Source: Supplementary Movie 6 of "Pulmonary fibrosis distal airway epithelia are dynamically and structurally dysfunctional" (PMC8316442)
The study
The authors grow primary human epithelial cells from small (distal, under about 2 mm) airways of donors with and without idiopathic pulmonary fibrosis on porous Transwell membranes at an air-liquid interface (ALI), film the cell layers, and test how ERBB/EGFR and YAP signalling affect collective cell movement and cell shape.

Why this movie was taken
It is one of a set comparing control layers left untreated or given different compounds. These are control cells (donors without chronic lung disease), filmed from day 14 to day 16 of ALI. They were kept in starvation medium for 24 h, treated with XMU-MP-1 (an MST1/2 inhibitor used to activate YAP; 1 µM, 2-4 h by the general protocol), washed, and imaged in fresh medium without the compound. Single panel, phase contrast, greyscale, no fluorescent marker. One frame every 20 min; the red clock (hours:minutes) runs from 00:20 to 48:00. 20x magnification, scale bar 100 µm.

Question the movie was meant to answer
After this treatment, what do the cells in the layer do over two days, in movement and in shape, and does it change with time?

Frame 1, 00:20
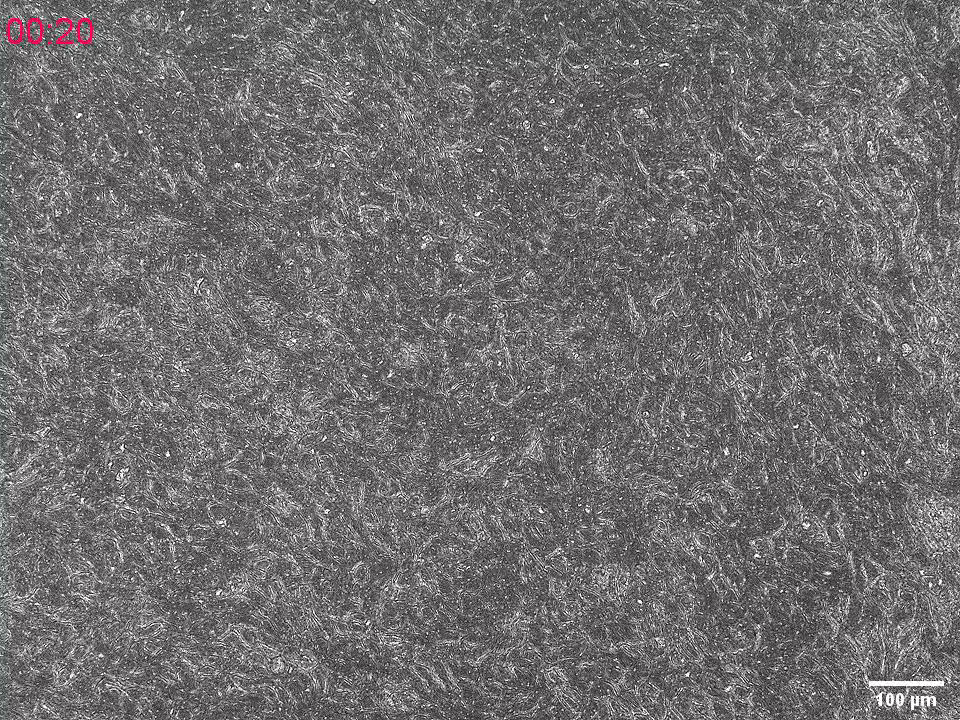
Distal airway epithelial cells from a donor without chronic lung disease form a closed sheet here, fed from below through a porous membrane and exposed to air above. In such cultures basal progenitors normally give rise to secretory and ciliated cells over weeks. As the layer matures, its cells usually stop exchanging neighbours and become compact and caged, a state called jamming. The kinases MST1/2 normally act through LATS1/2 to keep YAP out of the nucleus. XMU-MP-1 blocks MST1/2, so YAP should enter the nucleus and work with TEAD to switch on genes, including, in other epithelia, the EGFR ligand amphiregulin. Because the drug has been washed out, the movie asks whether a brief pulse can set the cells moving and elongating, and for how long.

At the start the sheet is confluent, with no gap or free edge to migrate into. Many phase-bright borders are long and curved rather than a tidy cobblestone, and neighbouring streaks share a direction over tens of micrometres, so some cells are probably already stretched and locally aligned. Overlapping cells and membrane pores blur individual outlines, so shape is uncertain. One frame cannot show whether the layer is flowing or jammed, and YAP itself is unlabelled.

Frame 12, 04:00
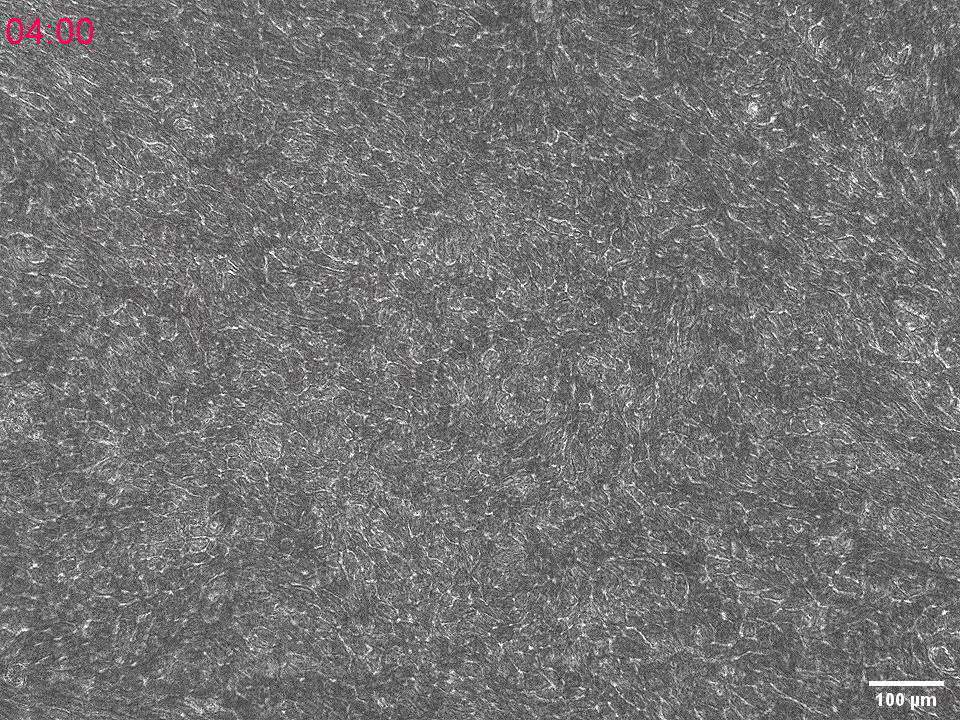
The closed sheet is flowing, not jammed, and it is gathering speed: its cells average about 20 µm per hour in the first hour and nearly 30 by 04:00. Conspicuous bright clumps near the densest borders, probably raised or rounded cells, are carried along with their neighbours at up to about 70 µm per hour, while cells on the opposite side creep at about 25 in another direction. Fixed marks do not shift, so this is not stage drift. No gap opens, so the cells must be moving while keeping their junctions, probably pulling on one another through cadherins and actomyosin and crawling on cryptic lamellipodia beneath their neighbours. The streams converge slightly, so cells in view are probably crowding.

The curved borders of the first hours give way to more parallel, oblique streaks in places, which fits local alignment along the flow. Softer contrast, however, makes cell shape hard to judge, and the sharper outlines just after 00:20 are probably only a focus change.

YAP–TEAD transcription, perhaps through amphiregulin and EGFR, could drive this, but relief from starvation could too. This movie alone cannot separate them.

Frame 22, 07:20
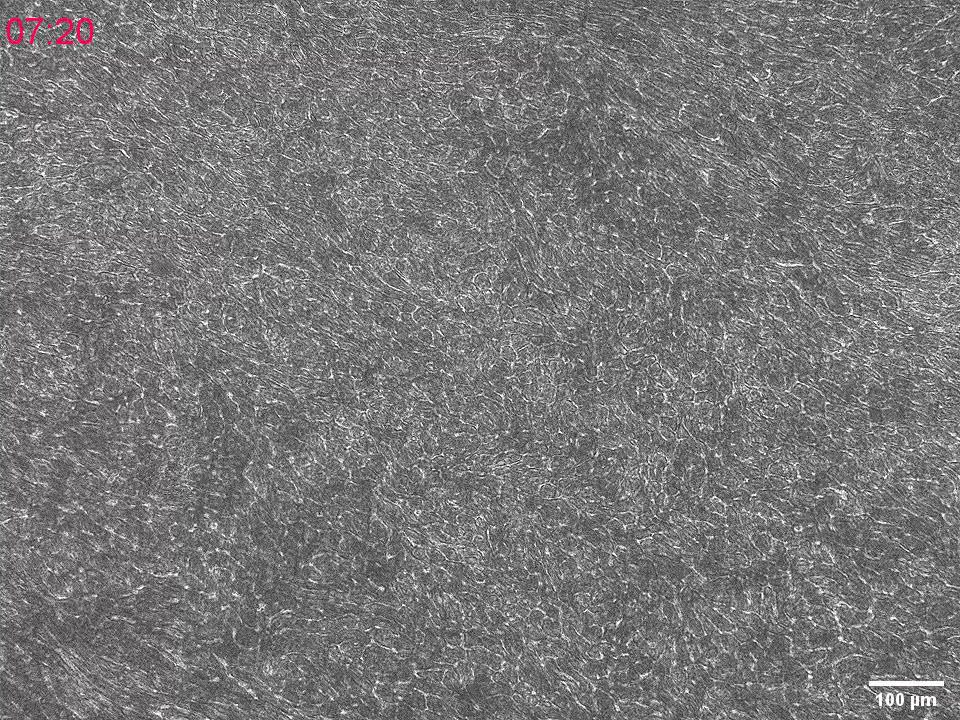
The sheet is becoming more fluid and more unified. Differently moving regions still share the field at 05:40, when cells at one end of the dense side run obliquely at about 50 µm per hour while those on the opposite side make only 25-30. By 07:20 nearly all cells head toward the dense side, and the average pace has risen from about 28 to 36 µm per hour. The speed falls off gradually across the field rather than at sharp boundaries, so cells shear past one another gently, probably by remodelling cadherin junctions as they crawl. No gap appears.

Alignment is patchy and changes within hours. In the slower region, curved arcs appear around 06:20, and by 07:20 a bundle of long parallel streaks fills the nearby corner, consistent with cells stretching locally. The middle of the sheet keeps shorter, curved borders, so any elongation is not uniform. Focus and overlapping cells still limit this reading of shape.

The layer is speeding up, not settling back toward jamming, hours after the drug was washed out. A delayed transcriptional response could explain this, but YAP activity is not visible.

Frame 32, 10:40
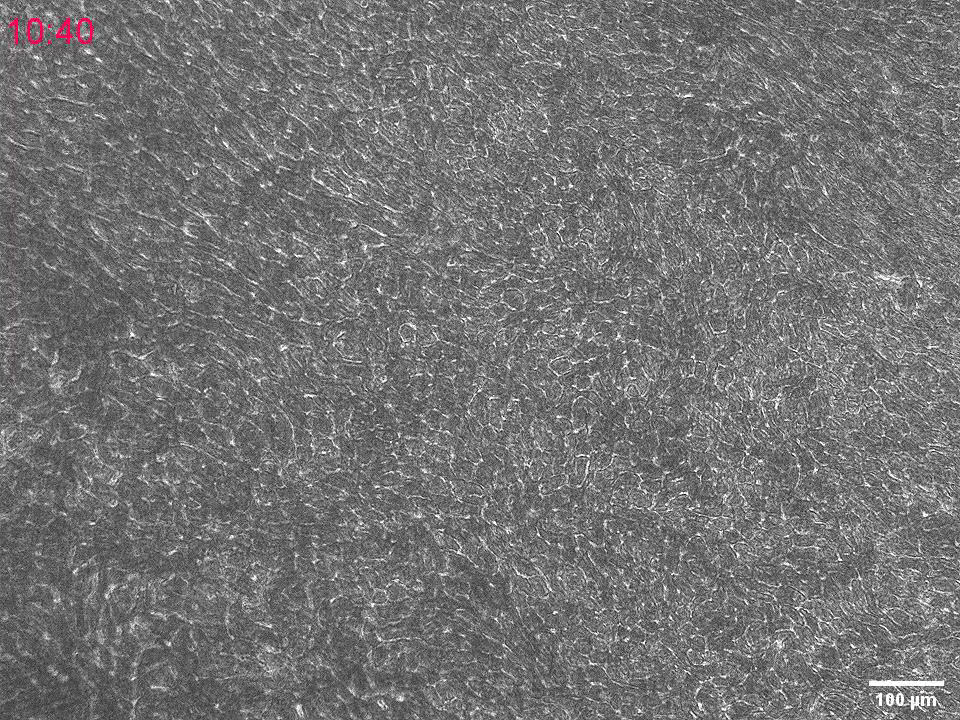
The stream is splitting. Cells in the middle and dense half still flow toward the dense side at about 40 µm per hour, a pace shared by the bright cluster there, but from about 08:00 the cells near the outer edge part company and run along that edge in opposite directions. By 09:30-10:40 the two branches reach about 60-70 and 40-50 µm per hour. Fixed marks stay put, and opposite motions in one field cannot come from stage drift.

This parting enlarges the area held by the cells between the branches by roughly 10-25% per hour. As no gap opens, those cells are probably spreading and flattening, with cells from lower layers perhaps rising to fill space. The same places change pattern: the corner bundle of stretched cells is gone by 10:40, replaced by a tangle of short borders, while parallel oblique borders spread from about 09:00 over several hundred micrometres near the other end of the edge. Those borders lie oblique to the direction of stretch, so simple pulling does not explain their angle. In the dense half cells keep rounder, closed outlines.

The layer remains unjammed; YAP's role remains a guess.

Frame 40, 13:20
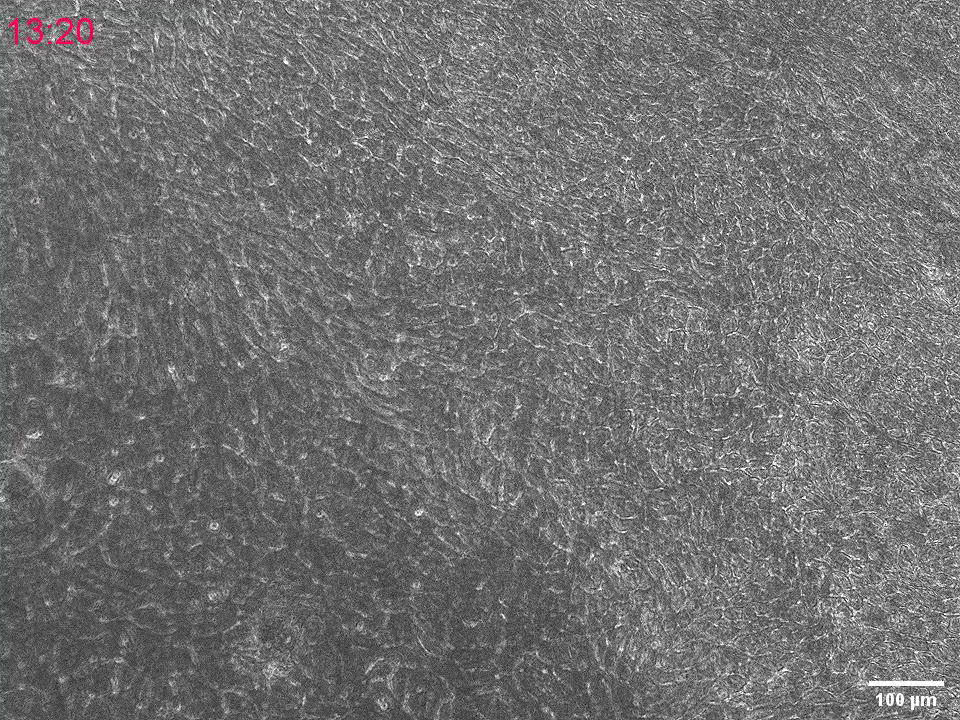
The layer is turning back on itself. Near the outer edge cells run along that edge at up to about 60 µm per hour in one branch and 40 in the other, and from about 12:00 they also bend away from the dense side. By 13:20 some 40% of the sheet is retreating from it, with the turning front at mid-field, while cells beyond the front still creep toward the dense side at only 20-30. The bright cluster's slowing to about 20 µm per hour fits this, so it marks a loss of forward flow rather than jamming.

Long parallel borders form a curved band through the centre by 13:20, close to where the two flows meet, and streaks near the outer edge turn steeper. Shear between the streams, acting through junctions, probably helps draw cells into line there.

Between the branches, where outlines look sparse and well separated, cells move apart fast enough to add roughly 10-20% to their area per hour. Cells there are therefore probably spreading or being joined by cells from below, although a focus change may exaggerate the effect. Small bright rings stay fixed as cells pass.

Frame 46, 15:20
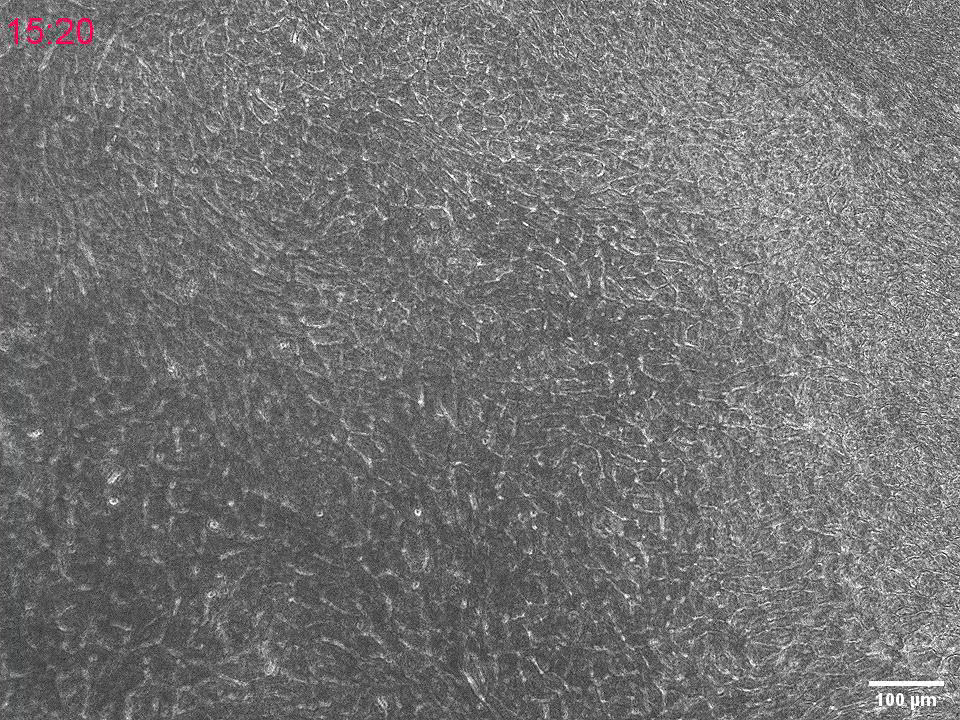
The flow is reversing, and the turning front sweeps through the sheet toward the dense side. At 13:20 cells retreated from that side only over the outer half; by 15:20 they do so over nearly four fifths of the field, with the front some 300 µm farther on. Cells in the middle retreat at about 50 µm per hour, while those near the dense side slow to 20-25, mostly moving along it. The front outruns the retreating cells' start by one layer after another, so motion is probably handed on through junctions as each row is pulled by the one ahead. Small rings stay fixed, so this is cell movement over the membrane.

Long-range alignment is being lost meanwhile. The curved band through the centre fades between about 14:00 and 15:00, and by 15:20 parallel borders persist mainly near the outer edge, with short borders pointing several ways elsewhere. Nearby, oblique streaks give way to closed, polygonal outlines, as if some cells relax when the shear direction changes.

Distinct outlines spread toward the dense side along with the front. Cells there are being drawn apart, so spreading may contribute as well as focus. Lost alignment is not evidence of jamming.

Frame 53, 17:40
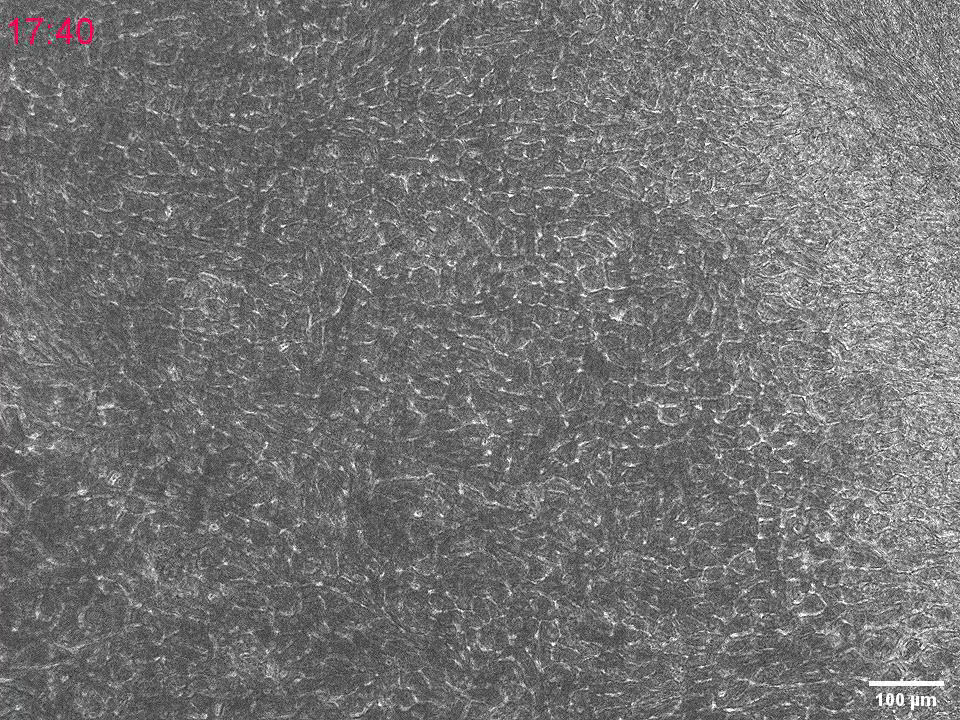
The reversal is nearly complete: by 17:40 almost all cells move away from the dense side, typically at 45-50 µm per hour, and only a slow pocket at one end of that side has yet to join. A textured patch and, later, a bright speck travel with this flow at 50-60 µm per hour past fixed marks. Cells nearest the outer edge turned first and those on the dense side last, so the retreat probably spread as each row pulled on the next through its junctions.

The last large domain of aligned cells is breaking up. Parallel oblique borders near the outer edge persist until about 16:00, then give way from about 16:20 to short, separate borders; by 17:40 oblique streaks remain mainly along that edge, while borders elsewhere run mostly crosswise, closer to the new flow.

The zone of distinct outlines widens by more than 100 µm on the dense side, where retreating cells draw apart by roughly 6-9% in area per hour; toward one end of the outer edge cells converge instead. Spreading where the flow starts and crowding where it arrives would fit, though focus may add to the contrast. YAP's part remains untested.

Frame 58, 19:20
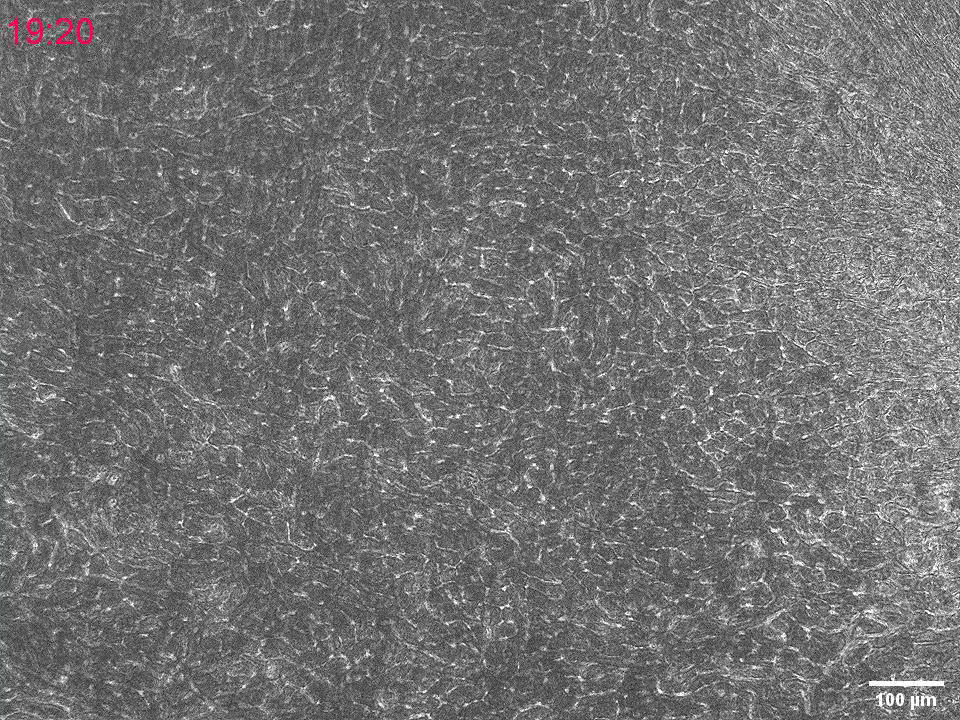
The whole sheet now flows away from its dense side nearly a day after the pulse: the last pocket that lagged at 17:40 has begun to follow, at only about 15 µm per hour, against 35-50 elsewhere. Near the dense region, a bright speck and a patch of steep, stretched borders move away from it together at roughly 50 µm per hour, while small rings elsewhere stay fixed. Cells are therefore moving over the membrane as a group, with no gap opening and no clear slowing.

Cell alignment keeps remodelling as they go. Crosswise borders replace the departing steep patch, and most oblique streaks along the opposite outer edge have given way to short, separate borders. Cells arriving with the flow probably account for part of this, and reorientation through junctional pulling for the rest.

Distinct outlines extend farther into the dense side even though cells flow the other way. Cells ahead of the slow pocket pull away from it, enlarging the area there by up to about 15% per hour, so spreading or thinning is likely, with focus perhaps adding to it. Whether YAP sustains the movement remains unknown.

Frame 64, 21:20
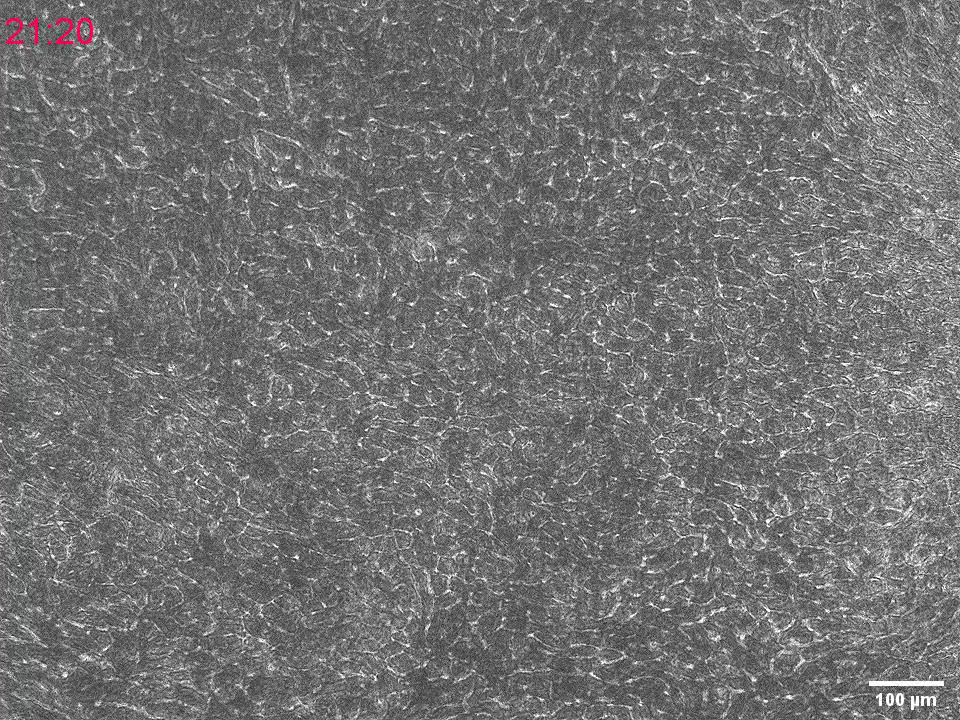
The sheet is now moving as one coherent pack, still away from the dense side. A steep stretched border and a textured patch near that side, and from 20:00 an upright curved border roughly 500 µm away in the opposite half, all travel the same way at about 35-45 µm per hour, close to the average for the whole field. The steep border stays recognisable for two hours, so its cells are mostly being carried along together, with little local neighbour exchange. Junctional coupling probably spreads traction this far.

The pocket that lagged at 19:20 has caught up: a coarse oblique seam in that dense corner moves obliquely at 50 µm per hour or more, partly along its own length. Cells there still draw apart by about 15% in area per hour, so they are probably spreading as they are pulled into the flow. In the outer half the stream begins to bend along the edge as well as toward it.

Faint parallel oblique streaks return along the outer edge by 21:20, where short borders dominated at 19:20. The aligned state may therefore recur, though soft focus leaves cell elongation uncertain.

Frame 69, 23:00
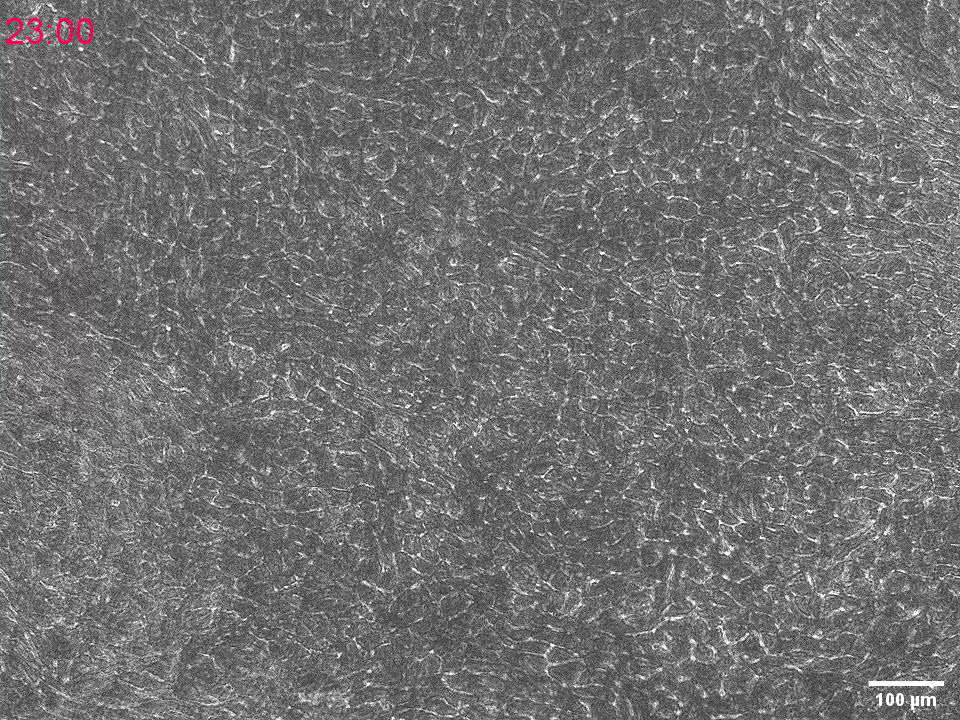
The sheet is still moving as a connected pack, and its path is starting to bend. An upright border and a crosswise streak in the dense half travel at roughly 30 µm per hour, but cells elsewhere make 40-55, so the pack as a whole has hardly slowed. In the outer half cells now move obliquely, along the outer edge as much as toward it. The two borders remain recognisable as they travel, so cells still move largely together, with limited neighbour exchange, past rings that stay fixed.

The fastest cells, about 50-55 µm per hour, are in the dense corner that lagged at 19:20. Long parallel oblique borders become clearer there by 23:00, roughly along the local flow, while below them fine streaks give way to polygonal outlines. Cells in this corner are drawing apart by about 9% in area per hour, so stretching as they leave is a fair explanation, with a focus shift perhaps sharpening the view.

The opposite edge gains a patch of fine, closely spaced oblique texture from about 22:00. The cells there hardly converge at this time, so crowding remains unproven and focus may explain it.

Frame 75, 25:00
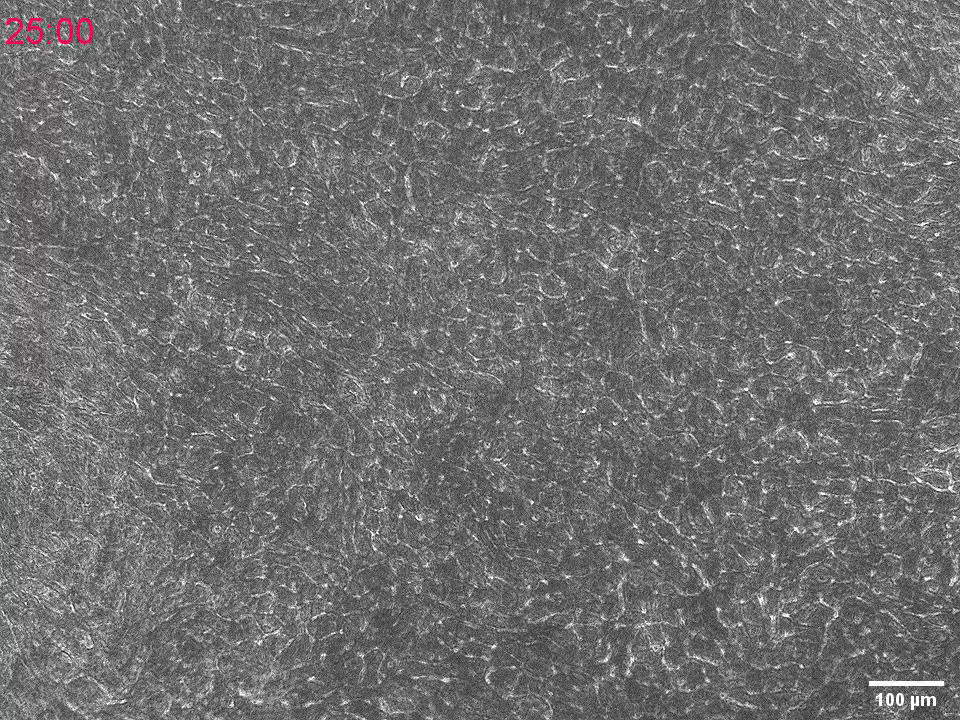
The sheet keeps flowing a day after the drug pulse, at about 40 µm per hour overall, and it is turning. On the dense side a crosswise border and a forked, steep border about 250 µm apart move away from that side at roughly 30 µm per hour, but cells in the outer half now run obliquely, more along the outer edge than toward it, at about 45. Only one end of that edge is slow, near 25. Small rings stay fixed on the presumed membrane. A bright cluster of borders enters from outside the field by 25:00, so the flow extends beyond what we see.

Travelling together does not mean rigid caging. The crosswise border persists, but the fork gradually loses its long oblique foot as it travels, so cells there are probably remodelling junctions and changing shape within the pack.

In the outer half, parallel oblique streaks become more continuous, close to the direction in which their cells travel, so they may be lengthening along the stream. The oblique bundle in the dense corner is softer again although its cells still move fast and draw apart, so focus probably governs how clearly stretching shows.

